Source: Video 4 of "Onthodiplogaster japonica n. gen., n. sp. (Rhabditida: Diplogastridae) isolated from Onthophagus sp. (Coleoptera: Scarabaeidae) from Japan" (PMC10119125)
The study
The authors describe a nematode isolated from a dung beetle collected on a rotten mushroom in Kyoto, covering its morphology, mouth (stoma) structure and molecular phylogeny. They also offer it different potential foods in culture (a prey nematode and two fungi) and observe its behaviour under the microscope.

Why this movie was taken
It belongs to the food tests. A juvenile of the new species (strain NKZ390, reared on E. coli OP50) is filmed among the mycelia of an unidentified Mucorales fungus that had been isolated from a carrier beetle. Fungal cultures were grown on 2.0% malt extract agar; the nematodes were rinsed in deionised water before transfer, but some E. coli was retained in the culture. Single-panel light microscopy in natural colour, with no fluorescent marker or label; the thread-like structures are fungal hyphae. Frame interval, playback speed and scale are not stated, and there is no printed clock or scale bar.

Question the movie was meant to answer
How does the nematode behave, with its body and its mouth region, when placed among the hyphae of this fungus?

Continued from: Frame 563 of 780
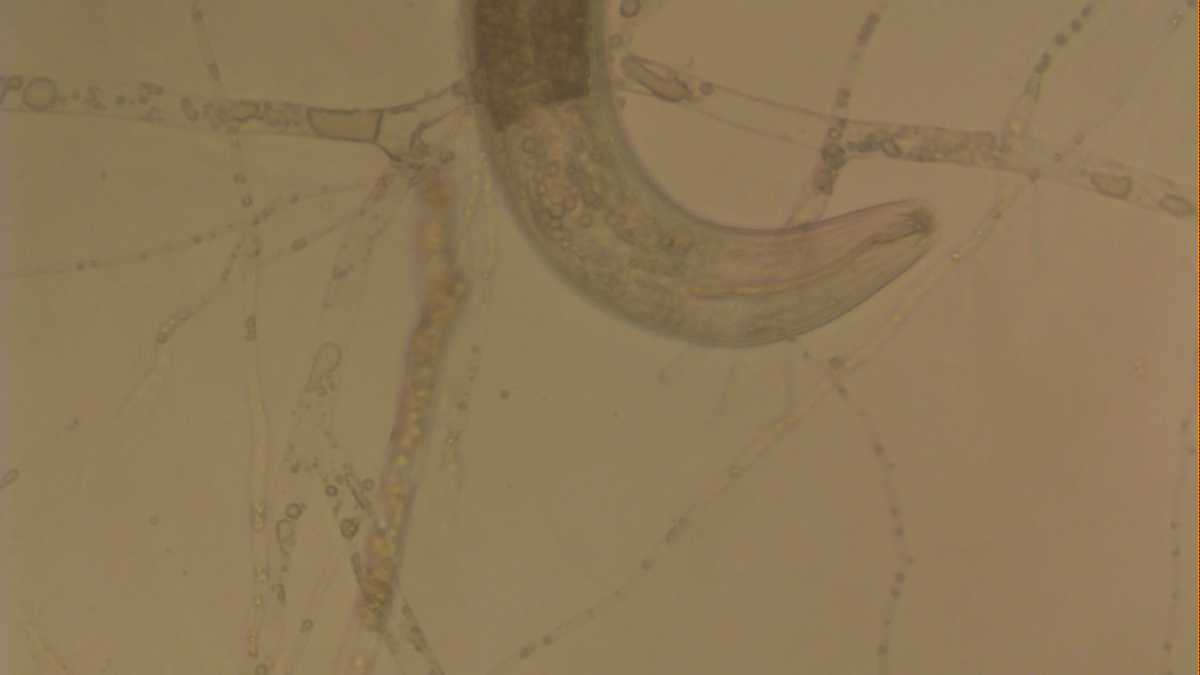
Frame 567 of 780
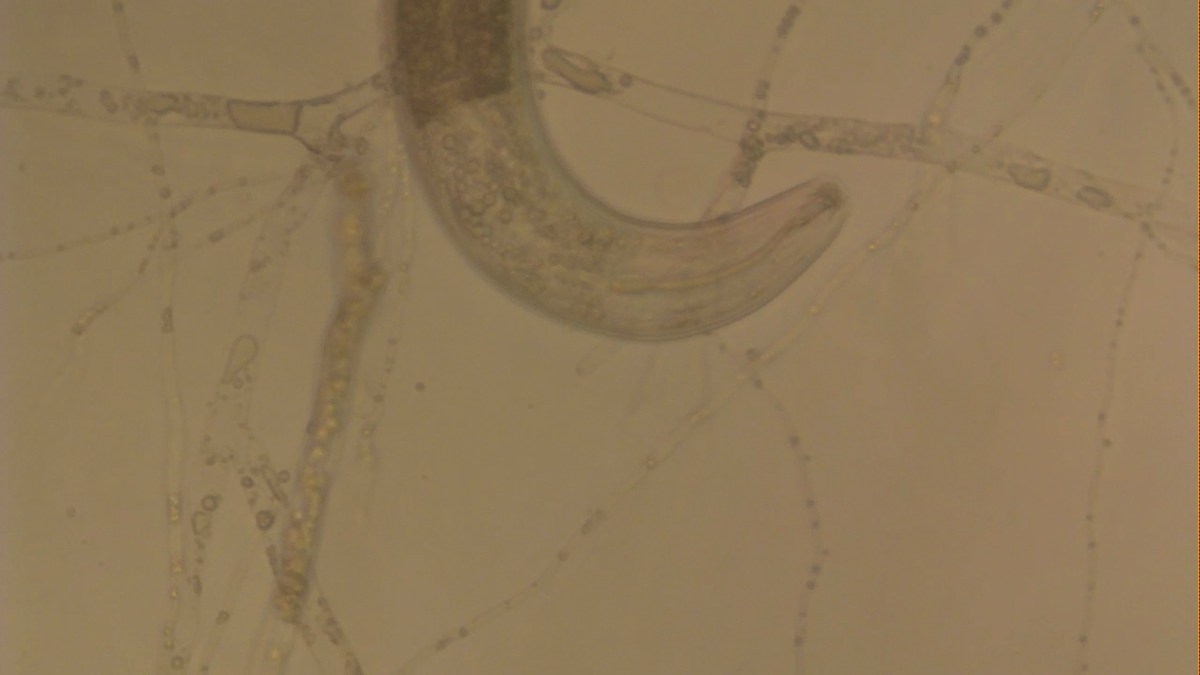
The juvenile is curling its head further inward, a small search bend with almost no crawling. Measured against the hyphal junction and the beaded hypha, the lips move about one-sixth of a body width toward the broad hypha and away from the beaded one they had been approaching. The front of the dark intestine and the outer curve of the neck barely move relative to the same hyphae, so the forward advance has slowed or stopped. Muscle on the inner side of the head bend has probably shortened a little more, reversing the slight opening seen before.

The lips still appear to stop short of the broad hypha, which keeps its outline and droplets, so this is an approach without evident biting. The rounded refractile bodies around the rear pharynx keep their arrangement, and the lumen shows no opening and closing, giving no sign of pumping or food transport, though so few frames could miss a cycle. The lip region looks softer, but focus could account for that.

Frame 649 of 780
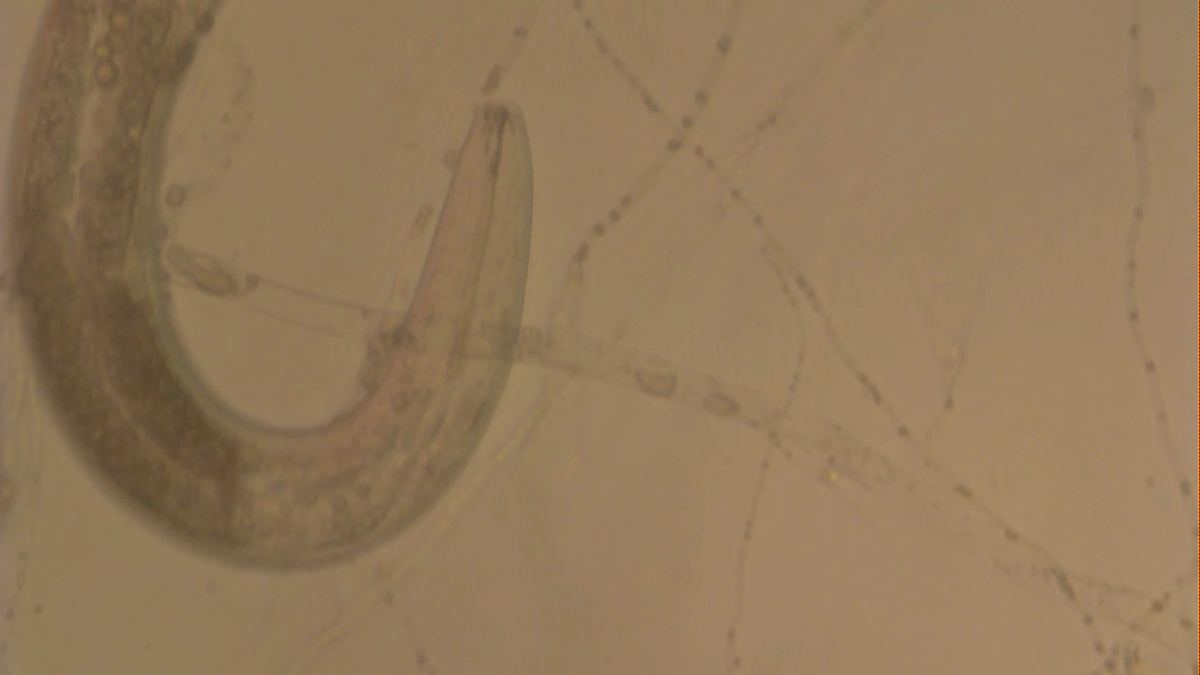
The juvenile resumes forward crawling along a tightening curve, so the inward head bend just before was the start of a push across the second broad hypha. By frame 575 the lips reach this hypha close to its junction, and until about 583 they lie directly over or under a chain of small dark bodies and one oval refractile body. They reach the far edge by about 585, swing along it until about 599, and are clear of it by about 605. The front of the dark intestine follows by nearly two body widths over the interval. Whole-body thrust therefore carries the head, probably as the bend passes backward along the muscle bands.

This crossing is a good chance to feed, because the mouth meets the hypha just where its contents are densest. The hypha continues on both sides of the neck without a visible break, but the neck covers the stretch the lips touched, so a change in its contents cannot be judged here. The dark stoma lining overlaps the dark hyphal bodies, which hides any tooth stroke. The lips leave view from about 619 to 646, so contacts then are unknown. They now lie beside a thin beaded hypha. The pale line within the intestine is probably its lumen, with no evident food transport.

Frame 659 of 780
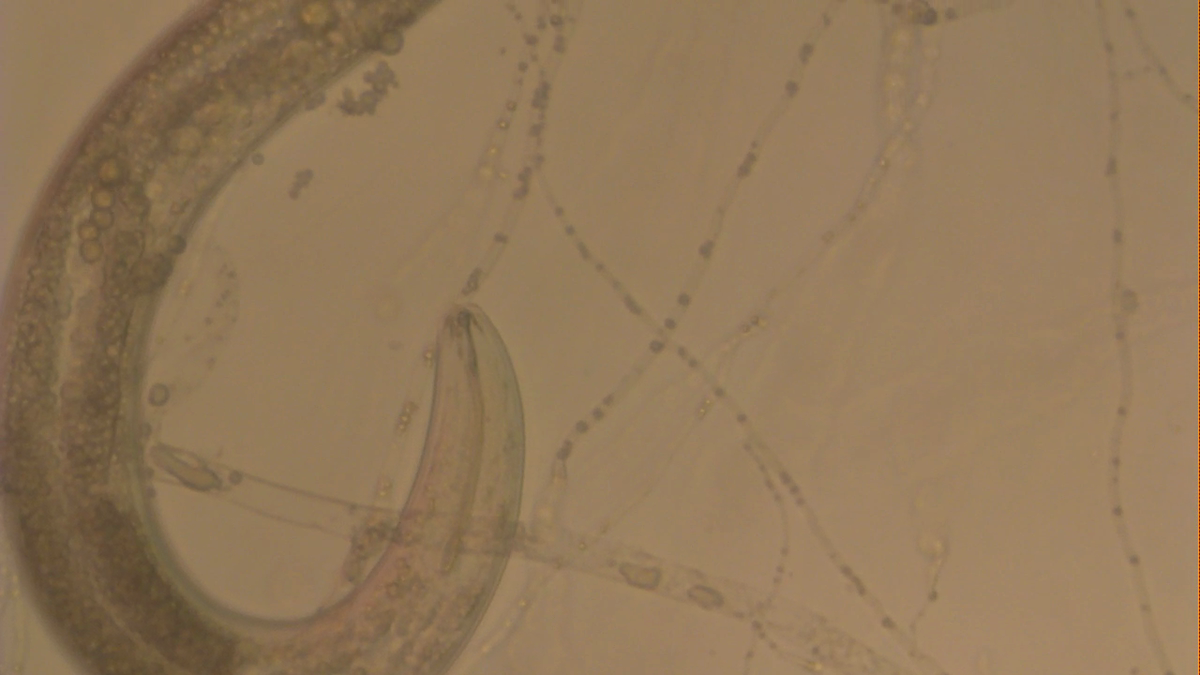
The juvenile has stopped pushing forward and is holding its lips at the thin beaded hypha, so this is a pause for possible sampling rather than another crossing. Almost all of the apparent displacement is the field being moved: measured against the hyphal crossing, the lips shift by only about a tenth of a body width, as the tip of the head flexes slightly further inward. Inner-side muscle probably shortens a little there while the tight body curve is maintained.

The bead nearest the lips keeps its spacing and shape throughout. The fainter bodies beside the head, perhaps the same hypha continuing, were already separated before the pause, so the worm has not visibly severed or emptied anything here. Lip contact is plausible but depth is uncertain, and no tooth stroke or pharyngeal pumping is resolved.

More of the body is now in view. Large refractile droplets in or near the intestine are probably lipid stores, and do not indicate a fungal meal. The pale intestinal lumen shows no clear passage of food.

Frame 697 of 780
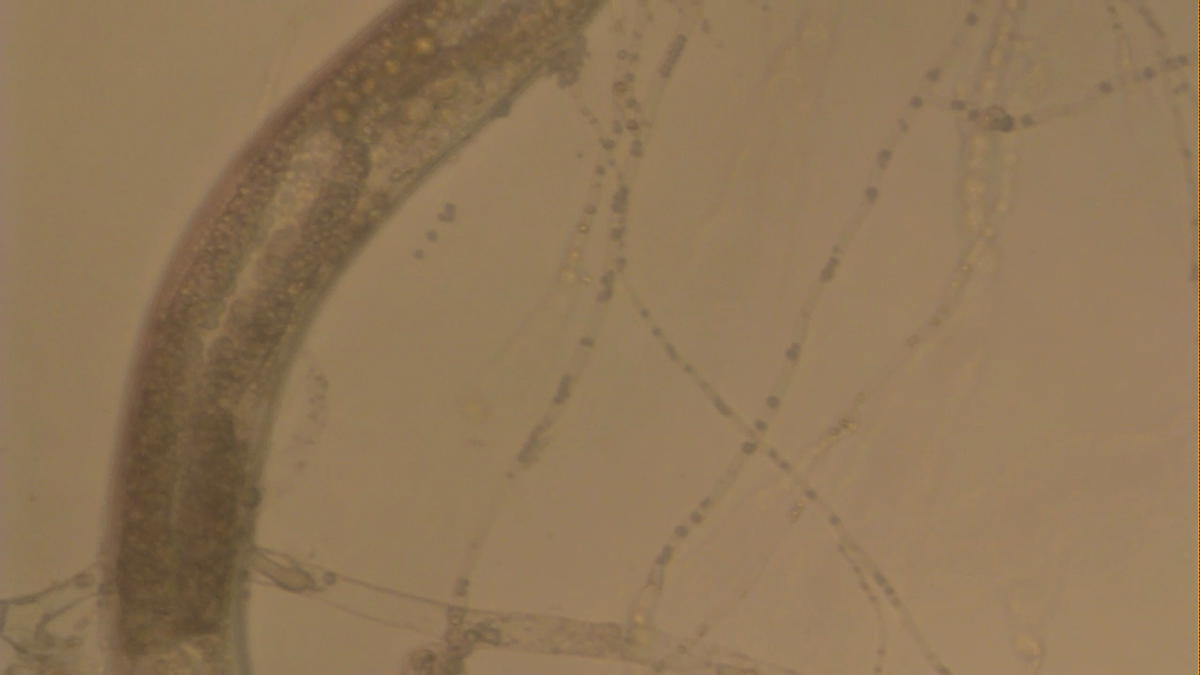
The juvenile ends its pause at the thin beaded hypha by backing away in another long reversal. Measured against the hyphal crossing, the lips barely leave until about frame 672, then withdraw quickly and pass out of view by about 682, at least about two body widths back. The intestinal lumen shifts tailward with them, so this is whole-body backing. The trunk then holds nearly still through frame 697. A small clump beside the thin hypha, uncovered as the lips leave, is drawn toward the retreating mouth and settles back against the hypha by about 691, so the lips had probably been touching material there. The hypha itself runs unbroken, and the faint bodies I called separated beside the head belong to it.

The second broad hypha, now uncovered, keeps its walls, but its contents near the junction differ from before the worm crossed. The oval refractile body sits about a fifth of a body width closer to the junction, and the dark bodies and granules around it are sparser. Side-branch droplets in the same focus look unchanged, so this change is local. Pressure from the crossing head and neck could have squeezed the contents along; feeding through a small wound could also have thinned them. No bite or leak is seen, so this is suggestive rather than proof.

A particle clump beside the trunk is carried backward, probably stuck to the cuticle.

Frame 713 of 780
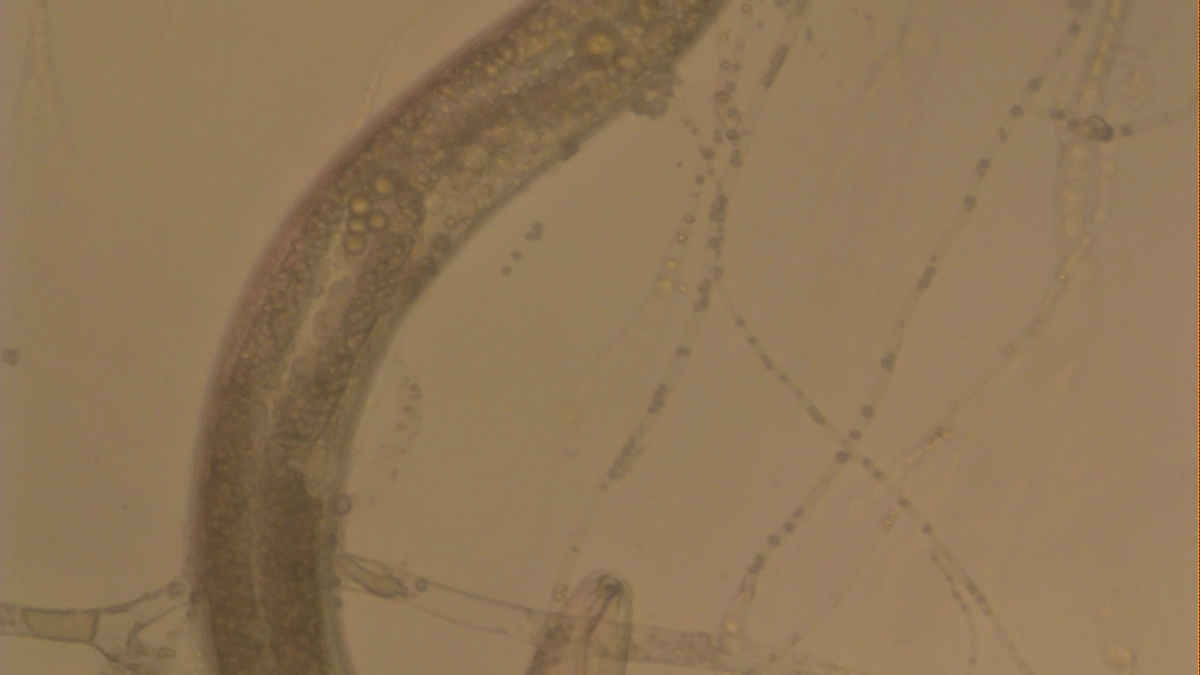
The juvenile has gone back to forward crawling and pushes its lips across the broad hypha again, so the last withdrawal was a brief reversal rather than departure. Measured against the hyphal crossing, the dark intestine slides headward by nearly half a body width. The head, curled round out of view, reappears by frame 705 and advances about half a body width more by 713, slowing toward the end. Trunk and head move together, so whole-body thrust probably carries the mouth. The particle clump now travels headward with the trunk, strengthening the idea that it is stuck to the cuticle.

By frame 713 the lips lie just past the broad hypha, beside the base of its thin beaded branch. The visible broad hypha on both sides of the head keeps its outline, which favours sliding over or under it to biting. The dark stoma lining shows no clear tooth stroke. The intestinal lumen moves with the body, giving no sign of food transport.

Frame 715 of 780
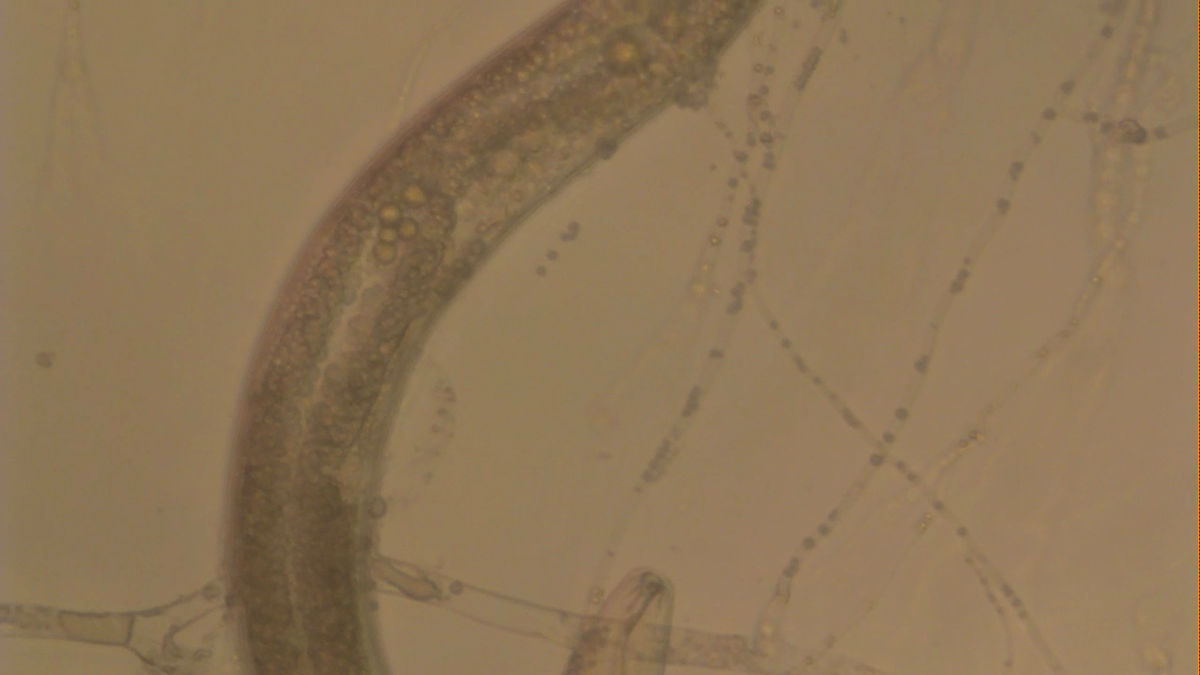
The juvenile has almost stopped, with its lips just past the broad hypha beside the base of the thin beaded branch, so the forward push is fading. Most of the apparent displacement is the field being moved: relative to the hyphal crossing, the lips advance only about a twentieth of a body width. The gut droplets in the trunk also shift slightly headward, which fits a last trace of whole-body thrust, although movements this small are near the limit of measurement. The muscle bands are probably holding the tight curve that keeps the mouth here.

The particle clump beside the trunk does not clearly keep pace with the droplets, so it may be only loosely attached, or the gut may slide a little inside the body wall.

The visible broad hypha keeps its outline on both sides of the head. The stoma lining shows no stroke and the intestinal lumen no passage of food, but two frames are too few to exclude brief sampling.

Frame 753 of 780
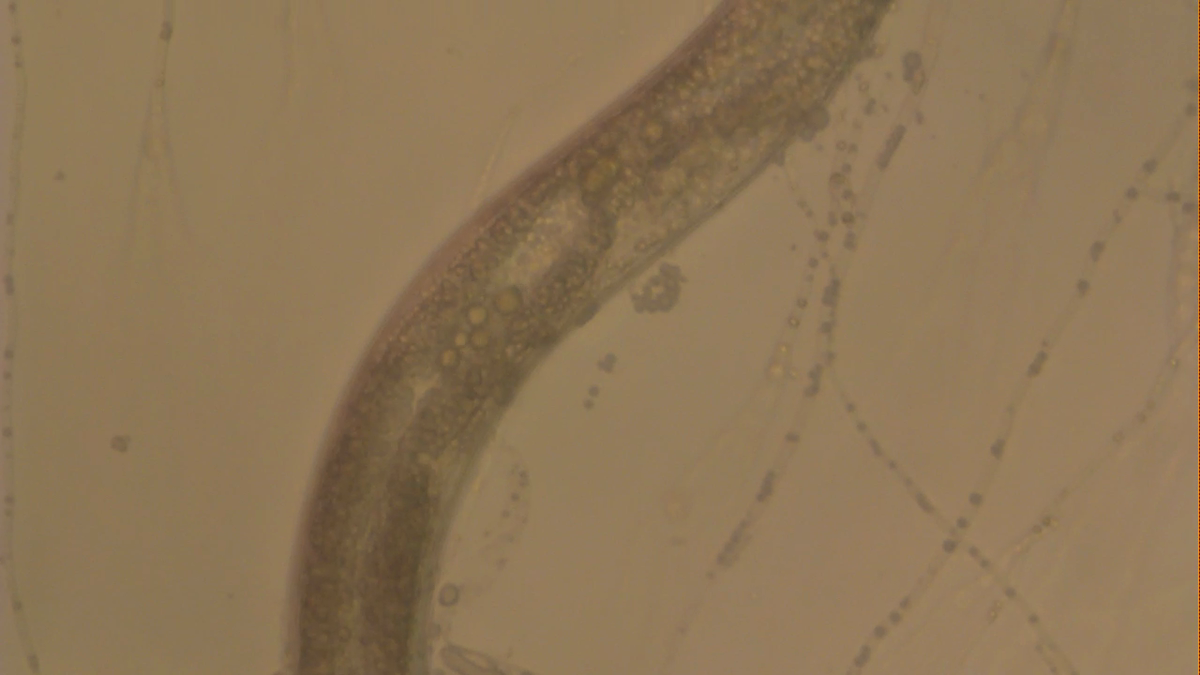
The juvenile makes a last small forward push, sweeps its mouth along the second broad hypha, then backs off it. Between frames 715 and 725 the lips swing by more than half a body width along the hypha, away from the trunk, and curl back down over its droplet-filled stretch, while the gut droplets edge headward until about 723. By frame 728 the head is out of view, and the droplets drift tailward by about 0.4 of a body width until frame 740, so the trunk reverses modestly. The droplets then move partly headward again, so backing has probably given way to another weak push.

The uncovered hypha remains in line through frame 747, with no visible severing, but its contents have been rearranged again: the clump beside the junction has lost its compact oval form and trails along the hypha, and granules next to it lie in streaks with clearer patches between them. The side-branch droplets look the same, so focus alone does not explain it. The crossing head may have pressed the contents about; withdrawal of some by the mouth is possible but not seen.

The particle clump slides headward while the droplets move tailward, then stays put, so it is not firmly stuck as I suggested. A pale oval in the trunk may be widened gut lumen or the gonad primordium, and does not demonstrate feeding.

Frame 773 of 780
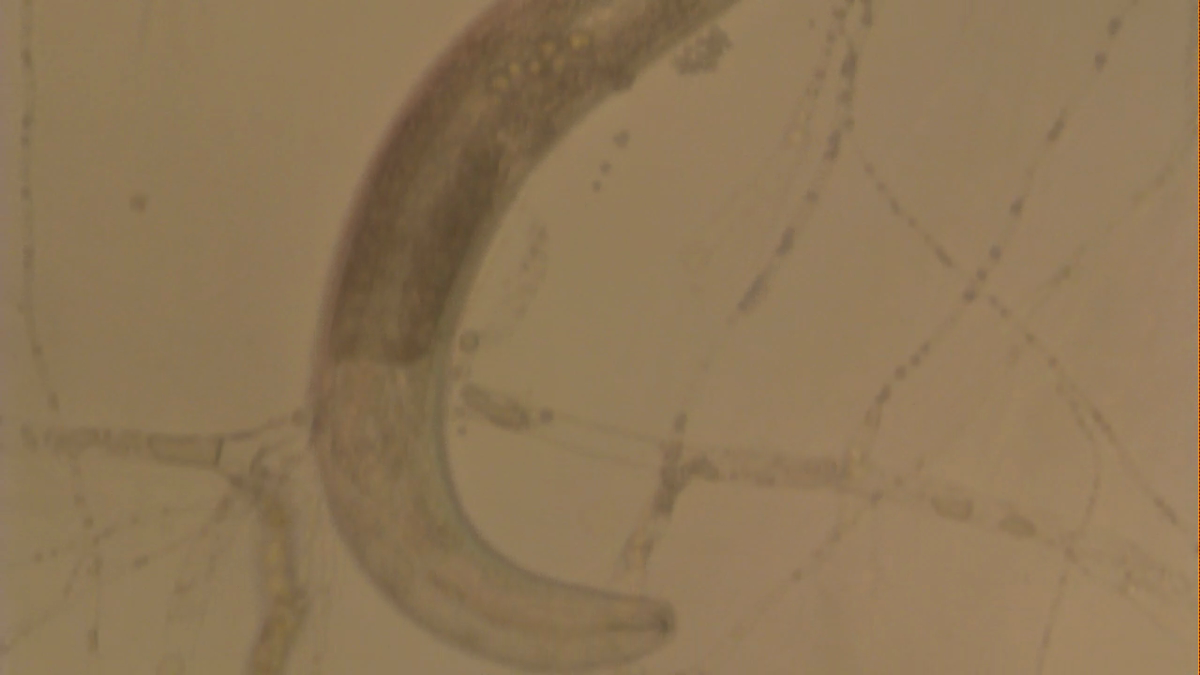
The juvenile's weak forward push has given way to another backward movement, leaving the mouth a little over one body width short of the second broad hypha. The small gut droplets drift tailward from about frame 757 onward, by about half a body width by 773, and the front of the dark intestine also retreats from 770 to 773, so this is probably whole-body reversal that starts gently and then quickens; the head reappears mainly because the field was moved. The neck remains tightly curled, probably by sustained inner-side muscle contraction.

The lips lie near the thin branch, but contact is uncertain and no tooth stroke shows. The broad hypha looks pale on the trunk side of its junction and droplet-filled beyond, but its outline continues without collapse, so emptying by the worm remains unproven.

The pale oval moves tailward with the trunk, while a large gut droplet lags behind and so comes to lie over its tail end. A droplet that shifts against the oval is probably in a different layer or free in a fluid space. That fits a gonad primordium lying beside the gut, but a widened gut lumen is not excluded, because focus also changes.

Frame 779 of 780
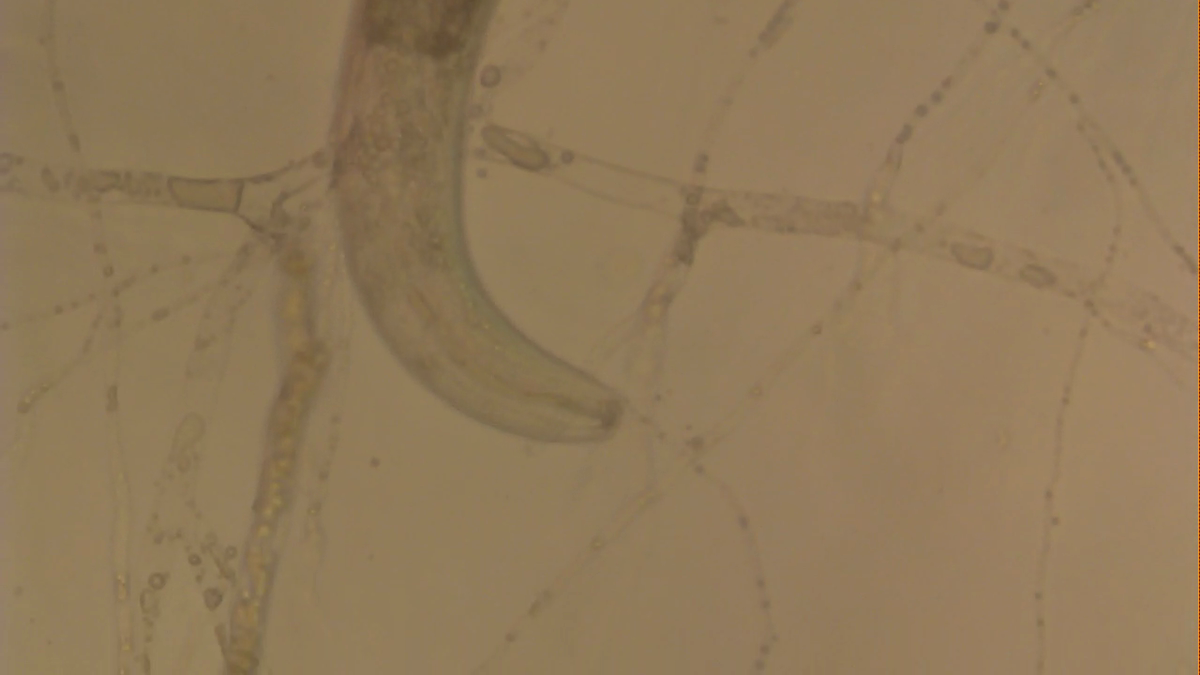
The juvenile continues backing as the film ends, with its tightly curled neck partly opening. Relative to the hyphal junction, the front of the dark intestine retreats by about half a body width. The lips travel further, about three-quarters of a body width, fastest around frames 775–776 and then more slowly. Trunk and head move together, so this is whole-body reversal, and inner-side muscle in the neck is probably relaxing at the same time.

The lips leave the thin branch, which still runs on past their former site. They end close to a faint beaded thread, where contact is uncertain. Sharper focus shows the pale part of the broad hypha as two intact, parallel walls. It is probably an aged, vacated segment, since it was already pale before the worm first crossed. The stoma and pharyngeal lumen also sharpen, without a tooth stroke or pumping cycle.

Across the movie, the juvenile probes, lingers and withdraws among the hyphae. The stoma appeared to open once at a junction, and the contents of the broad hypha beside its junction were rearranged and thinned where the lips and neck had crossed. These fit occasional feeding attempts, but no bite or passage of food is seen, and pressure from the body could also have moved the contents.

